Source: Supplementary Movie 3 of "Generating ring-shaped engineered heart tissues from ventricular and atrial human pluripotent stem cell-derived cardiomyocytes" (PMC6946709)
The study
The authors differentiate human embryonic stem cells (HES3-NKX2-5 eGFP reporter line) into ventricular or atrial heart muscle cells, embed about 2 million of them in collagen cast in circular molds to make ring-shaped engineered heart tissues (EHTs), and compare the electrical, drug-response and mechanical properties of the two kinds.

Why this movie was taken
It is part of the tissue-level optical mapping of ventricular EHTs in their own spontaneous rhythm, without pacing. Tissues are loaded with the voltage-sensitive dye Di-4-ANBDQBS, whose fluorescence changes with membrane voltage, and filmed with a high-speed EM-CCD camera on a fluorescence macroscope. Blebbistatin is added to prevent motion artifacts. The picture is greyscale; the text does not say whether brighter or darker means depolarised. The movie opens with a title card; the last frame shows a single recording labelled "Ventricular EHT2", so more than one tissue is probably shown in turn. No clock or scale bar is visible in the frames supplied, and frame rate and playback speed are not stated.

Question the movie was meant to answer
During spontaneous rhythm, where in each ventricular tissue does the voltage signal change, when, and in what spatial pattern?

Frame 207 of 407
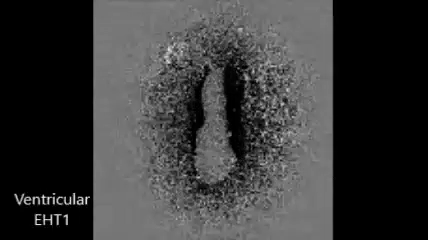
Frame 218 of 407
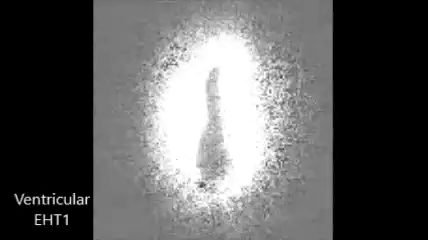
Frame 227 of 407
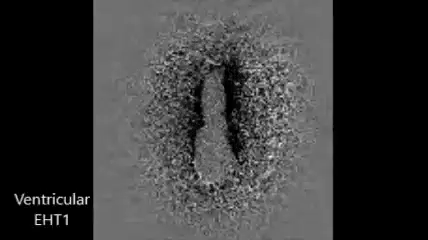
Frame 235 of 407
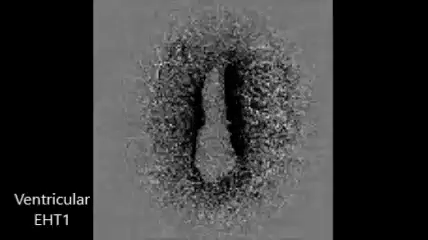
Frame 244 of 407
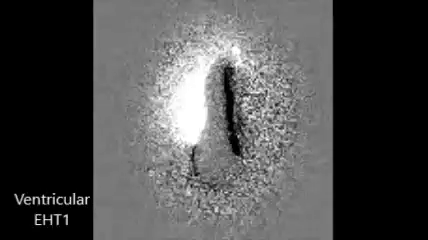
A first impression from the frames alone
One beat in five has a moved origin, and the last region to fire moves with it. Frames 128, 163 and 244 catch beats 1, 2 and 5 growing from the lumen side of the upper first arm, and the notes place beat 3 there too. In beat 4 the narrow end and both upper arms fire together. The last unexcited patch in frame 218 then lies on the wide end's inner margin toward the first arm, whereas in the other beats it is the lower opposite arm and adjoining wide end. In the kymograph, whose line crosses the opposite arm, beat 4 reaches the top of that arm within about a frame of the beat's onset. A new exit and a shifted late region on the other side of the ring suggest the effective origin really moved, perhaps to the narrow end or top of the opposite arm. The beat comes at most a frame or two early, and the original site leads again on the next beat. This suggests (inference) two automatic groups with nearly equal periods in one ring, or one deep focus with two exits.

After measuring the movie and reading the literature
One heartbeat in five started somewhere else
In one ring of lab-grown human heart muscle beating by itself, four of five filmed beats began on the same side, but one began near the narrow tip and finished in a different place, before the usual starting site led again.

A ring of heart muscle with one pacemaker should send a wave both ways and finish on the far side. If the pacemaker moves, the finish should move. In one ring, EHT1, that happened in one of five beats. It happened in none of five beats in EHT2.

What could not be tested comes first. One event cannot show how often this occurs or whether the usual focus was reset. The frame rate is unknown, so no interval or speed can be put in real units. The cause is therefore inferred.

What is seen is firm. Beats 1, 2, 3 and 5 appear on the lumen side of the upper first arm and finish on the lower opposite arm and nearby wide end. Beat 4 appears on both sides of the narrow tip and finishes at the wide end towards the first arm. Ordinary maps correlate at 0.92-0.96; beat 4 correlates at 0.65-0.68 with them. In beat 4 the top of the opposite arm is at 0.80 of full signal in the first lit frame, against at most 0.15 in the others.

A one-source model with free sampling phase places beat 4's source at the tip, with a mean error of 0.15 frame. The usual site gives 0.374. Adding the usual site as a second source gives 0.143, a gain no larger than ordinary beats show. Fusion is therefore not required, but not excluded.

Several measurements go against a separate, early pacemaker. The interval before beat 4 is the shortest of four, but intervals were drifting (34.0, 27.9, 26.0, 27.1 frames). The fitted speed is higher than in ordinary beats (75 against 45-55 pixels per frame), as a broad or hidden source might give. The new site is only about 36 pixels from the usual one and at the tip, not on the opposite arm. A faint patch one frame earlier lies near the tip, but similar patches occur elsewhere at rest. I favour a second region leading alone (about 50%), over one extended focus (25%) or fusion (20%).

The paper describes a primary pacemaker region in each ventricular EHT. Its only unpaced ventricular map resembles EHT2. I found no mention of a changing origin in the parts read. 

Such shifts are known: pacemaker translocations in flat stem cell-derived cultures and shifting foci in rodent cultures. In murine cultures blebbistatin made shifts rarer; this one occurred under it. What remains new is one optically mapped example in a three-dimensional human ventricular ring, modest in interest.

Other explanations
1. One extended or deep focus with two exits (about 25%). For: sites about 36 pixels apart; high apparent speed in beat 4. Against: the late region moved cleanly and the interval was shortest. Not excluded.
2. Fusion beat, usual site and tip firing within a frame (about 20%). For: the first-arm front in frame 216 is about where it is in beats 2 and 5. Against: adding the usual site as a second source improves the fit only from 0.150 to 0.143, while the same freedom improves ordinary beats by 0.024-0.030. Not needed, not excluded.
3. Sampling or display artefact (about 3%). For: spread takes only 2-4 frames and the display saturates. Against: sampling phase is free in the model and the usual site still fails; opposite arm top is two frames sooner relative to the first arm; no repeated frames in EHT1.
4. Re-entry or reflection (about 2%): the ring is quiet for over ten frames before beat 4.

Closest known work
PMC8920264 (opened), the nearest: pacemaker translocations, relocation of the pacemaker region across consecutive beats, in 2D stem cell-derived cardiomyocyte cultures on electrode arrays. Same kind of event; differs in being flat, electrode-based, with long recordings.
PMC9135279 (opened): software for detecting these.
PMC9541716 (opened): murine ventricular cultures; origin switches often; larger changes go with longer intervals and blebbistatin makes them rarer. Our one shift is under blebbistatin on the shortest interval, which goes against that trend but is n = 1.
PMC4452796 (opened): neonatal rat monolayers, 1.3 activation sites on glass and 2.8 on PDMS.
PMC7770336 (opened): two competing pacemaker regions in rat and human right atrium.
PMC5877903 (opened): automaticity model, background.
Left as new: one optically mapped example in a 3D ring of human ventricular cells, with the late region moving too. Searches covered openly licensed abstracts only.

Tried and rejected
Sampling phase as the cause: rejected. Repeated frames: none in EHT1. Fusion as a required explanation: the gain in fit is no larger than in ordinary beats. Mid-wall front tracking: weak signal fragmented the fronts and placed ordinary origins poorly; dropped for origins, though beat 4 still stood apart. Frame-215 patch as proof: downgraded. Opposite arm as the origin: the model prefers the tip, though the earliest-pixel centroid lies at (226,57). Milliseconds: frame rate unknown. The speed mismatch in beat 4, 75 against 45-55, is unexplained.

